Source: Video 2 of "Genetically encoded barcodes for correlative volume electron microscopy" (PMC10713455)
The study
The authors build EMcapsulins, genetically encoded protein nanospheres that carry metal-binding domains so that they can be seen by electron microscopy. Some versions also carry a fluorescent protein and an intrabody (a binder that works inside cells) directed at a chosen target.

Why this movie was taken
It is part of the tests of fluorescent EMcapsulins in living mammalian cells. A fully grown mouse oocyte (about 75 µm across, centred nucleus), arrested at prophase, was injected with two mRNAs and left at least 3 h to express them. Left, green: eUnaG-1M-Qt anti-mCherry, an EMcapsulin with the green fluorescent protein eUnaG and an anti-mCherry intrabody (mRNA at 112 ng/µl; a companion movie uses 224). Middle, magenta: mCherry-RAB11A, used to mark recycling endosomes. Right: merge. Airyscan imaging; 44 frames, printed clock 0.0 to 10.0 min, so about 14 s apart if evenly spaced. No scale bar.

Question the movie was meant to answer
Where is the EMcapsulin signal in the living oocyte relative to mCherry-RAB11A, and how do the two signals behave over time?

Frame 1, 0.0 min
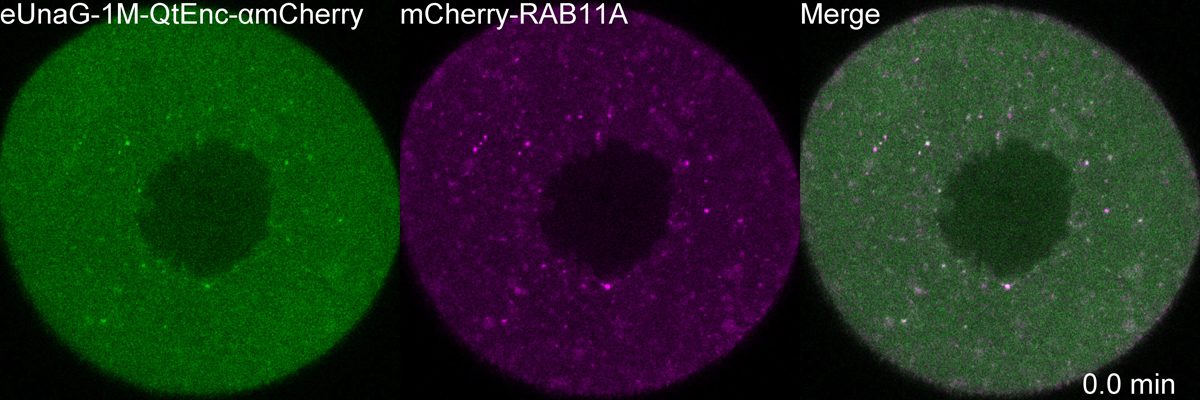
This fully grown mouse oocyte is held in prophase I, with its nuclear envelope intact and RAB11A working on membranes throughout a large cytoplasm. RAB11A is a small GTPase: its GTP-bound form sits on recycling vesicles, while GDP-bound protein can be extracted into the cytosol. In other mouse oocyte studies, these vesicles carry the actin nucleators Spire and Formin 2; with myosin V they stir the prophase cytoplasm by active diffusion and position the nucleus, while directed transport to the cortex is described at metaphase (PMC5021521, PMC7054987). The EMcapsulin is a multi-subunit protein shell made in the cytosol; its anti-mCherry intrabodies should tether it to mCherry-RAB11A, probably through several contacts at once. The experiment asks whether particles reach these vesicles and travel with them.

At the start, mCherry-RAB11A marks many small puncta, some close to the nucleus, above a cytosolic haze. The brightest have EMcapsulin counterparts and merge to near white, so some capsulin is probably already bound. Most eUnaG signal is nevertheless diffuse, consistent with free particles or ones bound to cytosolic mCherry-RAB11A. Both signals are reduced in the nucleus but not absent: eUnaG there is still over half its cytoplasmic level. Assembled shells, about 42 nm across in the parent protein (PMC6668986), should be too large for nuclear pores, so this is probably unassembled or smaller eUnaG-bearing protein. The nuclear border is uneven, perhaps because the surrounding cytoplasm pushes on it. One frame cannot show whether paired puncta move together.

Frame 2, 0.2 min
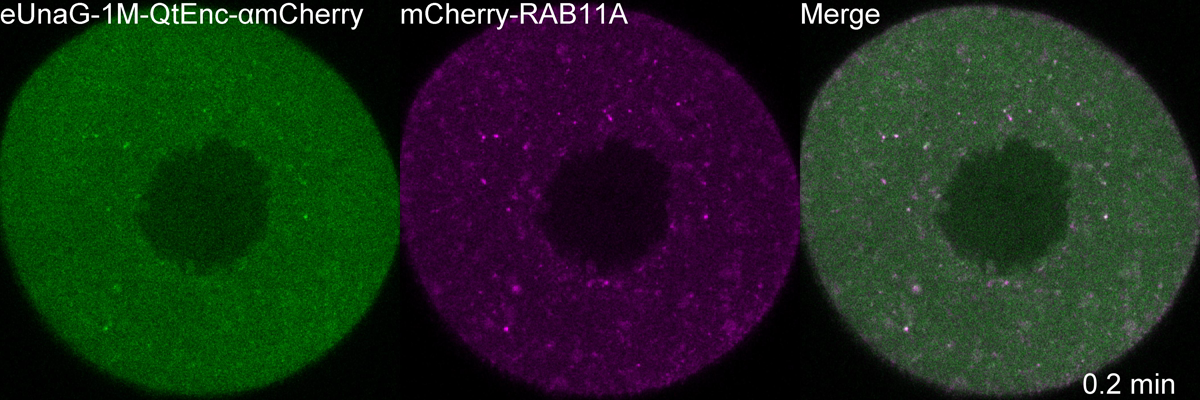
RAB11A vesicles reshuffle across the cytoplasm within about 14 s, while the larger, fainter RAB11A clusters near the nucleus and toward the cortex keep their places. Most puncta cannot be matched one to one. The brightest vesicle beside the nucleus at 0.0 min is replaced by a dimmer one less than 1 µm away with little EMcapsulin signal, which could be the same vesicle slipping out of focus or another. Vesicles several times smaller than their likely travel in this interval probably crossed the thin optical section or moved too far to follow. Active transport on actin by myosin Vb, known from other mouse oocytes, would fit, but stirring by the active cytoplasm could contribute.

Two other puncta, one a few micrometres from the nucleus and one in the outer cytoplasm, seem to persist with shifts of 1–2 µm, and both carry EMcapsulin signal in this frame. That supports binding to RAB11A membranes, though two time points do not prove co-transport. The diffuse eUnaG signal is about 5% lower, in the nucleus as well as the cytoplasm, probably the start of photobleaching. The nuclear outline changes only slightly.

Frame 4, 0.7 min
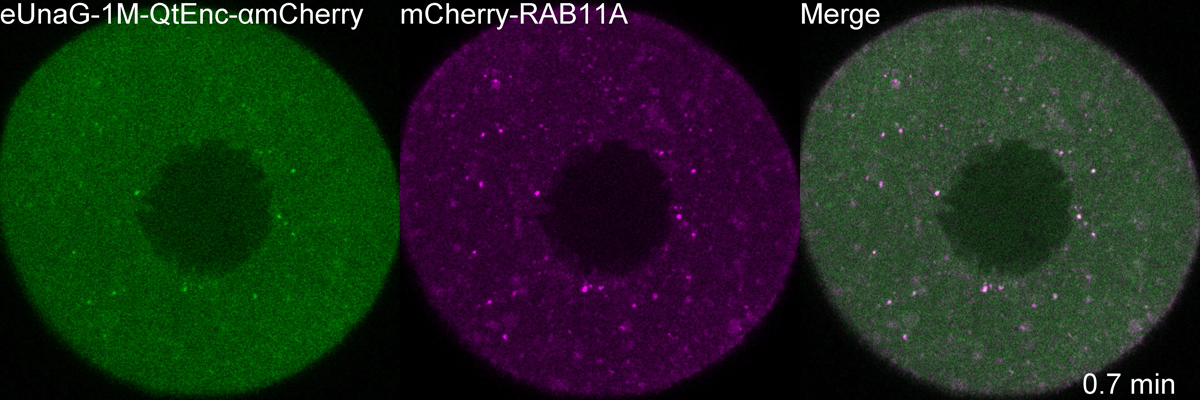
RAB11A vesicles keep turning over in the section, but some now dwell. A bright vesicle, possibly a small cluster, appears just outside the nucleus by 0.5 min and holds its place to 0.7 min with its EMcapsulin signal. Arrival from another focal plane, pausing on the actin mesh or clustering could each explain this. By 0.7 min, several more bright vesicles have appeared close to the nucleus on opposite sides, nearly all paired with eUnaG puncta. Repeated matching at new positions makes chance overlap unlikely and supports capsulins riding on RAB11A membranes, although few individual tracks can be followed.

The punctum in the outer cytoplasm drifts only 1–2 µm over the half minute, but its eUnaG partner is faint at 0.7 min, perhaps through focus or noise rather than release. The nucleus-side punctum noted earlier is no longer identifiable. The nuclear border has shifting small indentations, consistent with cytoplasmic forces. The diffuse capsulin signal is now about a tenth below its starting level, but it falls in the nucleus as well, so photobleaching is a better explanation than depletion onto membranes.

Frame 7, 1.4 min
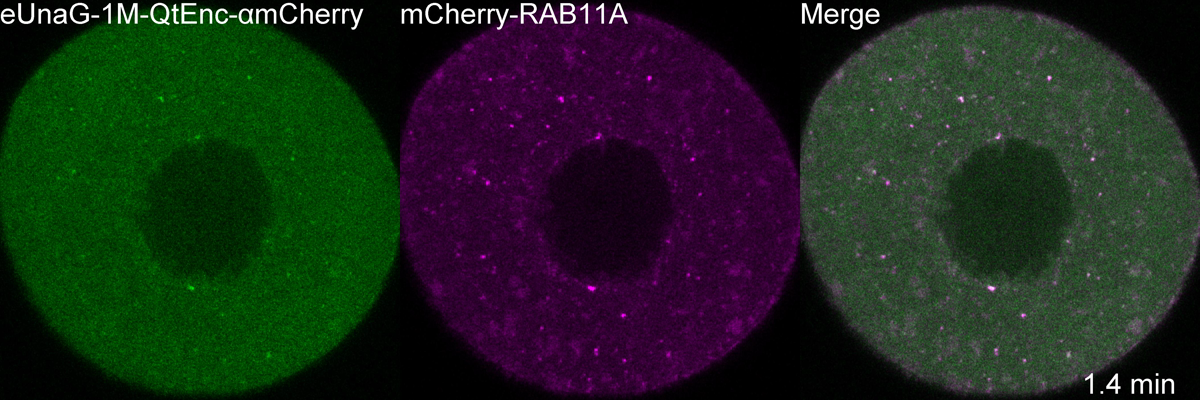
RAB11A vesicles show two behaviours over these 40 s: most enter and leave the section between time points, while a few stay long enough to follow, with their EMcapsulin cargo. A vesicle or tight cluster just outside the nucleus keeps both signals from 0.7 to 1.4 min while shifting only about 1 µm. A smaller one farther out appears to step 1–2 µm with its eUnaG partner between 0.9 and 1.2 min. These pairings strengthen the case for capsulins riding on RAB11A membranes, although identity across 14 s gaps is inferred.

The group of paired vesicles on one flank of the nucleus thins out and is gone by 1.4 min, so that gathering was transient; dispersal and movement out of focus are both possible. Larger, faint RAB11A clusters have no eUnaG counterpart that stands out in single frames; the diffuse pool and noise could hide a modest load. A narrow nuclear indentation persists, so cytoplasmic pushing alone may not explain it. The diffuse capsulin signal continues to dim slowly in both cytoplasm and nucleus, as photobleaching would, and the nucleus remains lower than the cytoplasm.

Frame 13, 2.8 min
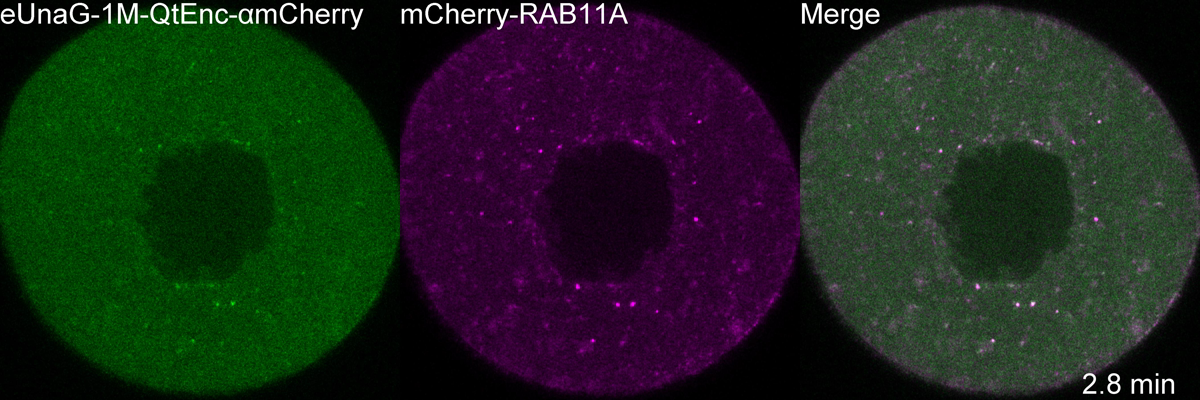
RAB11A membranes keep turning over, but dwelling now recurs at different sites beside the nucleus. The bright vesicle or cluster followed earlier is dimmer but still in place with capsulin at 1.6 min, and only a faint trace remains by 1.9. Two further stops overlap: one just outside the nucleus from 1.6 to 2.3 min, and another slightly farther out from about 1.9 to 2.8 min, with a neighbour about 3 µm away at the end. Their EMcapsulin signals match, so binding seems to last through pauses, which may reflect tethering to the actin mesh or brief stalls.

An elongated RAB11A patch about 5–6 µm long, faintly present since the start, becomes clearer near the nucleus and stays in place. No single frame shows an obvious eUnaG partner, but across the interval eUnaG is about a tenth higher there than around it. That is roughly the share expected from its modest RAB11A signal, so these loosely packed membranes do bind capsulin, at a level close to the noise.

The nucleus goes from rounded to boxy, with flattened sides, changing shape within tens of seconds. The narrow indentation is lost by 2.8 min, weakening my reason for doubting that cytoplasmic pushing alone formed it. Actin-driven agitation, which produces such fluctuations in other fully grown mouse oocytes (PMC9424315), is a plausible source.

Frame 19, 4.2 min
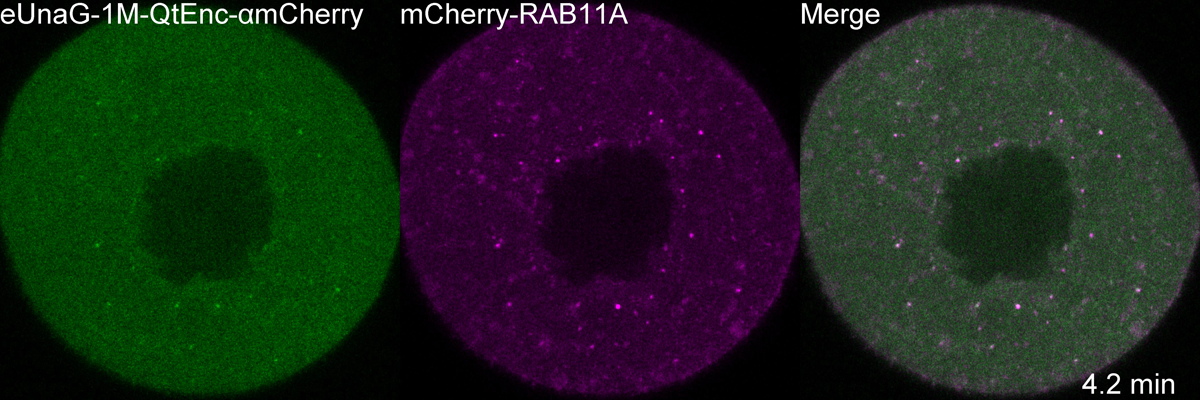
RAB11A vesicles linger in greater numbers during this interval, and their EMcapsulin cargo stays with them. A string of bright vesicles along one flank of the nucleus lasts from 2.8 to 3.7 min, then is more spread out and mostly dimmer by 4.2 min. One member gives the longest stop so far, staying within about 2 µm just outside the nucleus from 2.8 to 4.0 min with capsulin signal in most frames. A second vesicle, away from the nucleus, recurs from 3.5 to 4.2 min, drifting about 2 µm outward with its eUnaG signal. That is evidence of co-movement, but the net drift is slow, so passive carriage by the cytoplasm or halting motor transport would both fit.

The elongated RAB11A patch persists and is probably a long-lived endosome cluster shifting through focus. Its capsulin is weak in any one frame but present over the interval, about in proportion to its RAB11A.

The nuclear border changes from flattened to scalloped, with several notches by 3.7 min and further reshaping by 4.2. Local, changing forces from the surrounding cytoplasm remain the likely cause.

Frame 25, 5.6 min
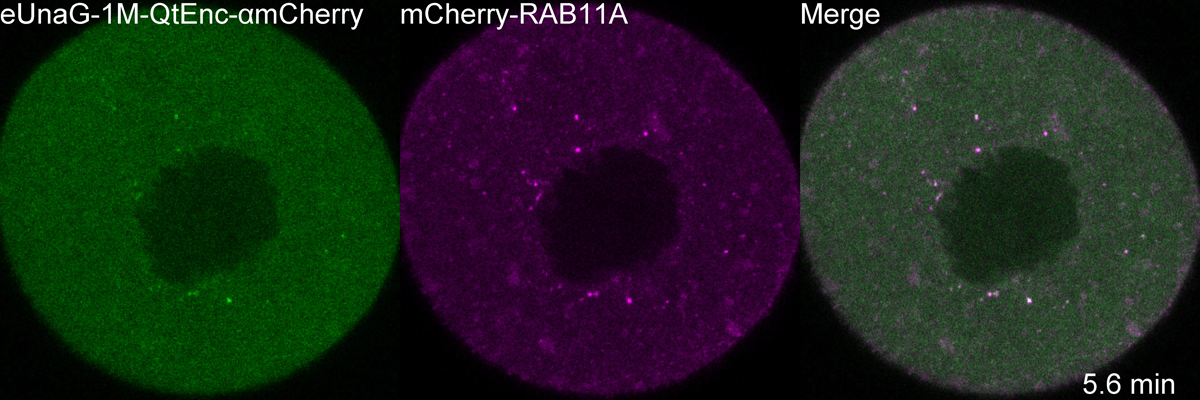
RAB11A vesicles now pause at several sites around the nucleus, and the brightest keep their EMcapsulin cargo. One vesicle on one flank can be followed from 4.9 to 5.6 min, drifting about 2–3 µm with its eUnaG signal, and by 5.4 min smaller paired vesicles have gathered beside it. Another on the opposite flank becomes bright by 5.4 min and holds within about 1 µm to 5.6, its capsulin strong at first and weaker later. Capsulin binding thus outlasts at least 30–40 s, and the slow drift again suggests tethering or interrupted transport rather than steady runs. By 5.6 min, more vesicles line the nucleus while the outer cytoplasm shows fewer, though a small focus shift could do that.

The RAB11A patch remains in place. Bright vesicles at its edge carry capsulin at 4.7 min, and its diffuse part also carries some, about 10–15% above the surroundings when the interval is taken together.

The nucleus rounds up, losing its deep notch by 4.7 min, then elongates into a skewed outline with only fine scallops by 5.6, consistent with fluctuating cytoplasmic forces.

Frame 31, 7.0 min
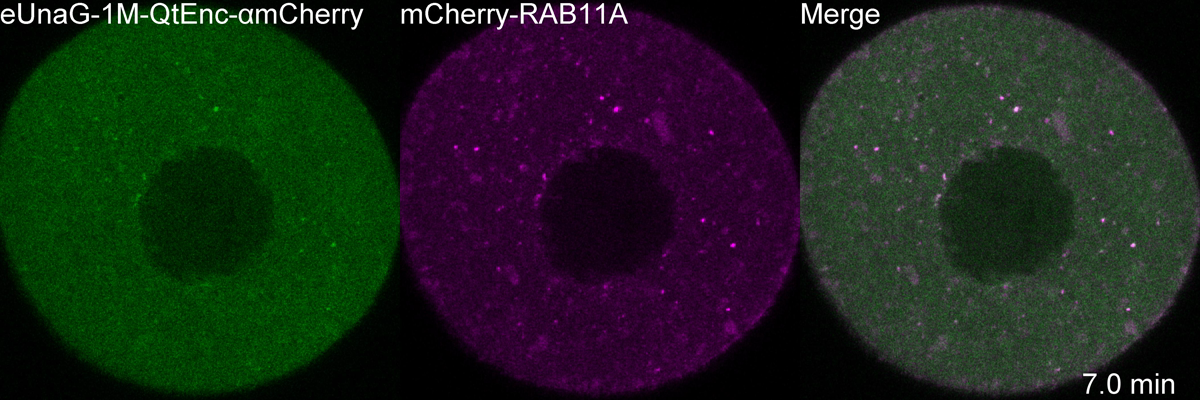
One RAB11A vesicle or tight cluster makes another long stop, staying within about 2–3 µm beside the nucleus from 5.6 to 6.8 min before vanishing from its site by 7.0. Its EMcapsulin signal varies but is clear at 6.1 and 6.8 min, so if this is one structure, capsulin can stay bound for over a minute. Such a hold suggests tethering, though trapping in dense cytoplasm would also fit.

More paired vesicles appear together near the nucleus and the RAB11A patch at 6.3–6.5 min. One drifts about 3–4 µm roughly parallel to the nuclear surface by 7.0, its capsulin signal weakening, perhaps with focus. Others are soon lost. By 7.0 min bright vesicles are more dispersed, so the gathering around the nucleus at 5.6 was temporary. The patch itself persists, with a faint capsulin signal that is lost in the noise of single frames.

The nucleus gradually draws in its lobe and becomes rounder, keeping fine scallops: the deformation is reversible, as expected if cytoplasmic forces fluctuate against an elastic envelope. A slightly darker area inside it, probably the edge of the nucleolus, becomes faintly visible, so the section through the nucleus may be shifting a little as well.

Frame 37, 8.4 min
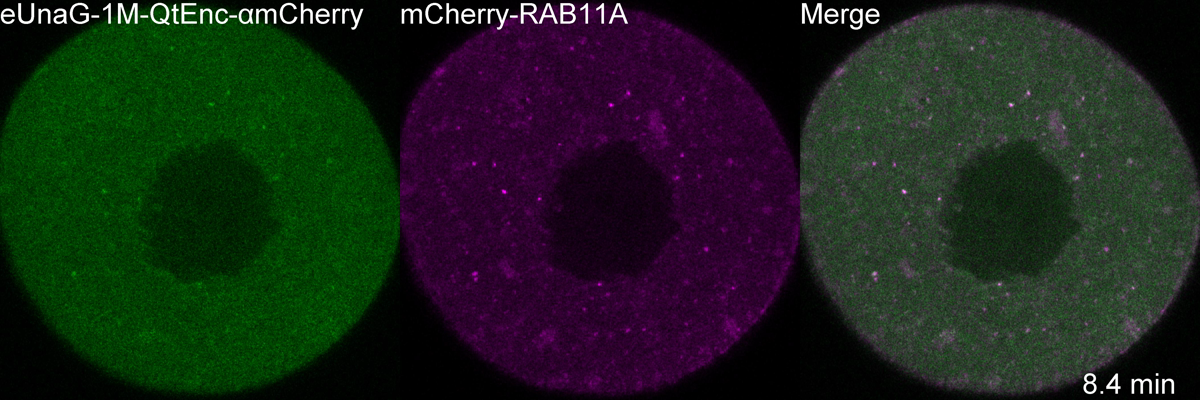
RAB11A vesicles keep cycling between brief stops and loss from the section, with EMcapsulin aboard when they are bright enough to judge. Two bright neighbours away from the nucleus stay close together, shifting 1–2 µm by 7.2 min with capsulin signal, then both leave by 7.5. A smaller vesicle between them and the nucleus holds within about 1 µm from 7.2 to 7.7. Bright vesicles become scarce by 8.2 min and reappear at 8.4 at several sites, most of the brightest with eUnaG. The quick return suggests exchange with other focal planes or a slight focus shift, not loss of RAB11A membranes.

One nuclear flank is occupied repeatedly, including at nearly the same place from 7.9 to 8.4 min. One tethered vesicle or successive visitors could explain this.

The RAB11A patch stays put. Over the interval it holds about a tenth more capsulin than its surroundings, roughly in line with its RAB11A, although no single frame shows this clearly. The nucleus loses its roundness, raising a blunt corner by about 7.7 min that persists to 8.4, so the earlier rounding was one phase of continuing fluctuation, probably driven by cytoplasmic forces.

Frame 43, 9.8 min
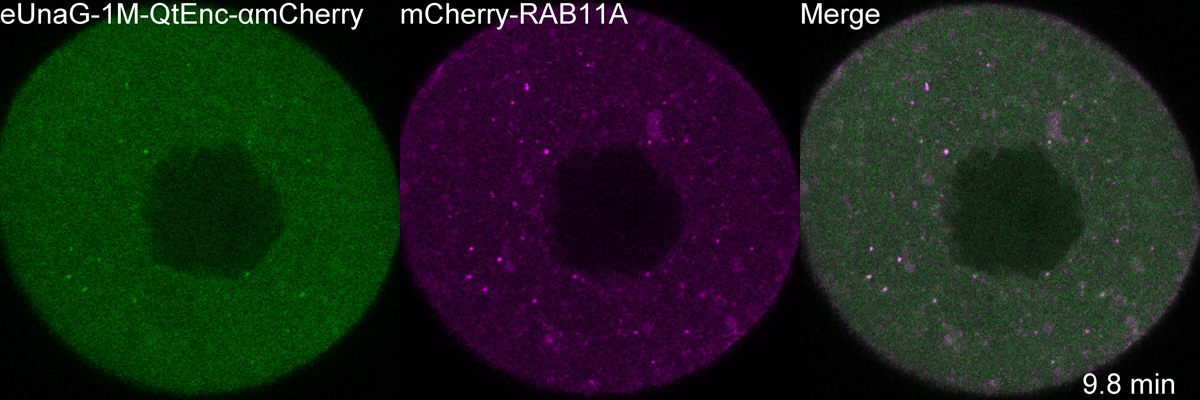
RAB11A vesicles still alternate between fast turnover and lasting stops, and this interval gives some of the clearer short tracks. One vesicle beyond the RAB11A patch drifts about 3 µm toward it from 8.9 to 9.6 min, with EMcapsulin signal that weakens late. Another sits beside the nucleus from 9.3 to 9.8 min, shifting only 1–2 µm; its brightness dips at 9.6, but capsulin is clear at the end. Both favour stable binding during slow carriage or tethering rather than sustained motor runs.

Capsulin rises with RAB11A on average, but individual vesicles depart from the trend. One far from the nucleus, seen at 8.9, 9.1, 9.6 and 9.8 min though not at 9.3, has about twice the usual eUnaG for its RAB11A each time, whereas a bright, elongated structure in the outer cytoplasm at 9.8 has about half. Repetition in the first case makes unequal loading likely; movement between channel exposures could explain the second.

The patch persists, with a vesicle near its inner end from 8.9 min onward. The nucleus forms a deep notch at 8.9 min, soon loses it, and ends angular with flatter sides, so its deformation remains reversible. A dark area inside it, probably the nucleolus, is at its clearest from 8.9 to 9.3 min. The section therefore cuts the nucleus differently than at the start, and part of the outline change could come from that.

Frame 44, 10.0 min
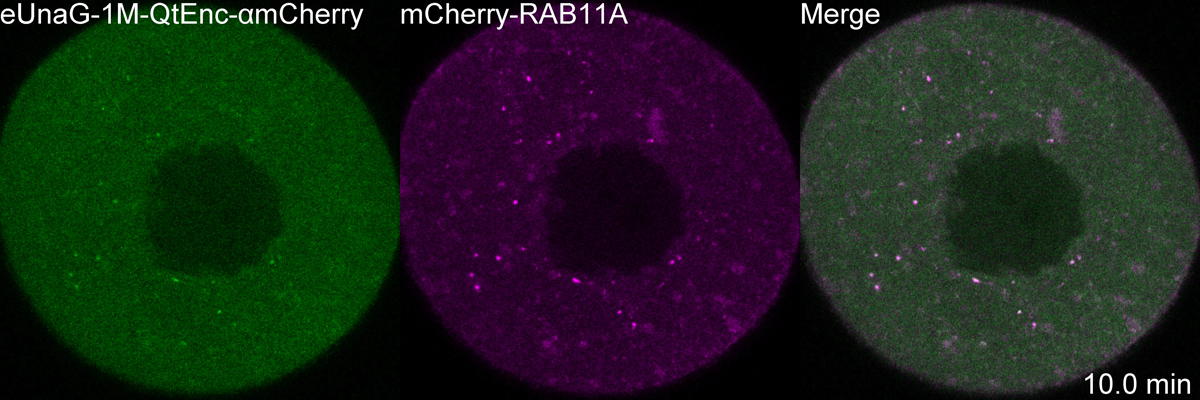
RAB11A vesicles refill the section around the nucleus in the last interval, several of them entering with EMcapsulin. Not all exchange: two neighbours in the outer cytoplasm persist from 9.8 to 10.0 min, one shifting 1–2 µm toward the other, both with eUnaG. A vesicle hugging the nucleus stays within about 1 µm but becomes brighter and elongated, with clear capsulin; it may have met its faint neighbour, or moved during the scan. The elongated structure noted at 9.8 appears about 2 µm away, more compact, with capsulin now within the usual range, so its low load at 9.8 may have been a timing effect between channels.

Over ten minutes, capsulins repeatedly mark the brighter RAB11A vesicles and stay with those that can be followed, while vesicle turnover continues. A large diffuse pool remains, perhaps because capsulin exceeds its membrane targets or binds cytosolic mCherry-RAB11A. It is about a quarter dimmer than at the start, in nucleus and cytoplasm alike, most likely from photobleaching. Without an untargeted capsulin, intrabody specificity remains untested. The nucleus stays angular and regains small notches, still reshaping, with both proteins reduced inside it but eUnaG still over half its cytoplasmic level.

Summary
This oocyte stays in prophase I, nuclear envelope intact, while RAB11A works on membranes scattered through the cytoplasm. Most vesicles turn over within the section in about 14 s, but some dwell: one, or a tight cluster, from 0.5 to 1.6 min, one from 2.8 to 4.0 and one from 5.6 to 6.8, all beside the nucleus, while another drifts about 2 µm from 3.5 to 4.2. EMcapsulin accompanies nearly all the bright vesicles, probably through several intrabodies per shell gripping mCherry. A large diffuse pool remains, dimming by about a quarter in cytoplasm and nucleus alike, most likely by photobleaching. In other prophase oocytes, RAB11A vesicles nucleate actin and stir the cytoplasm with myosin V (PMC5021521, PMC7054987); actin is unlabelled here, so motor activity, stirring and focus changes cannot be separated. Vesicles thin out around 8.2 min, return by 8.4 and surround the nucleus again at 10.0, so this is exchange rather than lasting redistribution. The nuclear outline keeps changing, notched at 4.2 min and angular with small notches at 10.0. Both proteins are reduced in the nucleus, but eUnaG stays above half its cytoplasmic level, so some eUnaG-bearing protein, probably unassembled, gets in.

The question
The movie answers this largely. EMcapsulin is mostly diffuse in the cytoplasm, with puncta that coincide with bright RAB11A vesicles throughout (0.0, 1.4, 4.2, 8.4 and 10.0 min). About 98% of the brightest vesicles carry eUnaG above noise, and dim ones carry it in similar proportion on average, so many that look empty are below detection. In a companion oocyte without capsulin, this channel shows only about a seventh as much signal relative to RAB11A, so bleed-through cannot explain the match. Tracks from 3.5–4.2 and 9.8–10.0 min support movement together. Frame spacing, a single optical section and possible delays between channels prevent most vesicles from being followed. Without an untargeted capsulin or mCherry alone, intrabody specificity is not proven. The unloaded oocyte shows similar vesicle persistence between frames and similar nuclear fluctuation, which argues against a gross effect of capsulin, but one oocyte of each kind cannot exclude a subtle one.

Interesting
First, capsulin binding tracks RAB11A across very different membranes. The faint patch near the nucleus, present from 0.0 min and obvious by 8.4, seems to lack capsulin in single frames, yet over time its eUnaG is 10–15% above the surroundings, roughly two-thirds or more of the usual ratio to RAB11A. I am fairly sure of this. Individual bright vesicles still differ about twofold, and one near 9.1 min carries double the usual load, perhaps through shell number or clustering. Simultaneous two-channel volumes and electron microscopy would test this.

Second, some vesicles dwell or drift only 1–3 µm in tens of seconds. Multivalent capsulins could in principle crosslink membranes, but short stops are about as common in the unloaded oocyte, so they probably belong to the system itself, perhaps through actin tethering. Faster volumes with and without actin disruption, in more oocytes, would test the cause.

Third, the nucleus deforms reversibly within tens of seconds, as in other fully grown oocytes, where actin-based forces drive the fluctuations and microtubules dampen them (PMC9424315). A nucleolus-like dark area emerging late shows that the section through the nucleus also shifts slowly, so part of the change may be geometry. Perturb actin, myosin Vb and microtubules separately while imaging a labelled envelope in three dimensions.

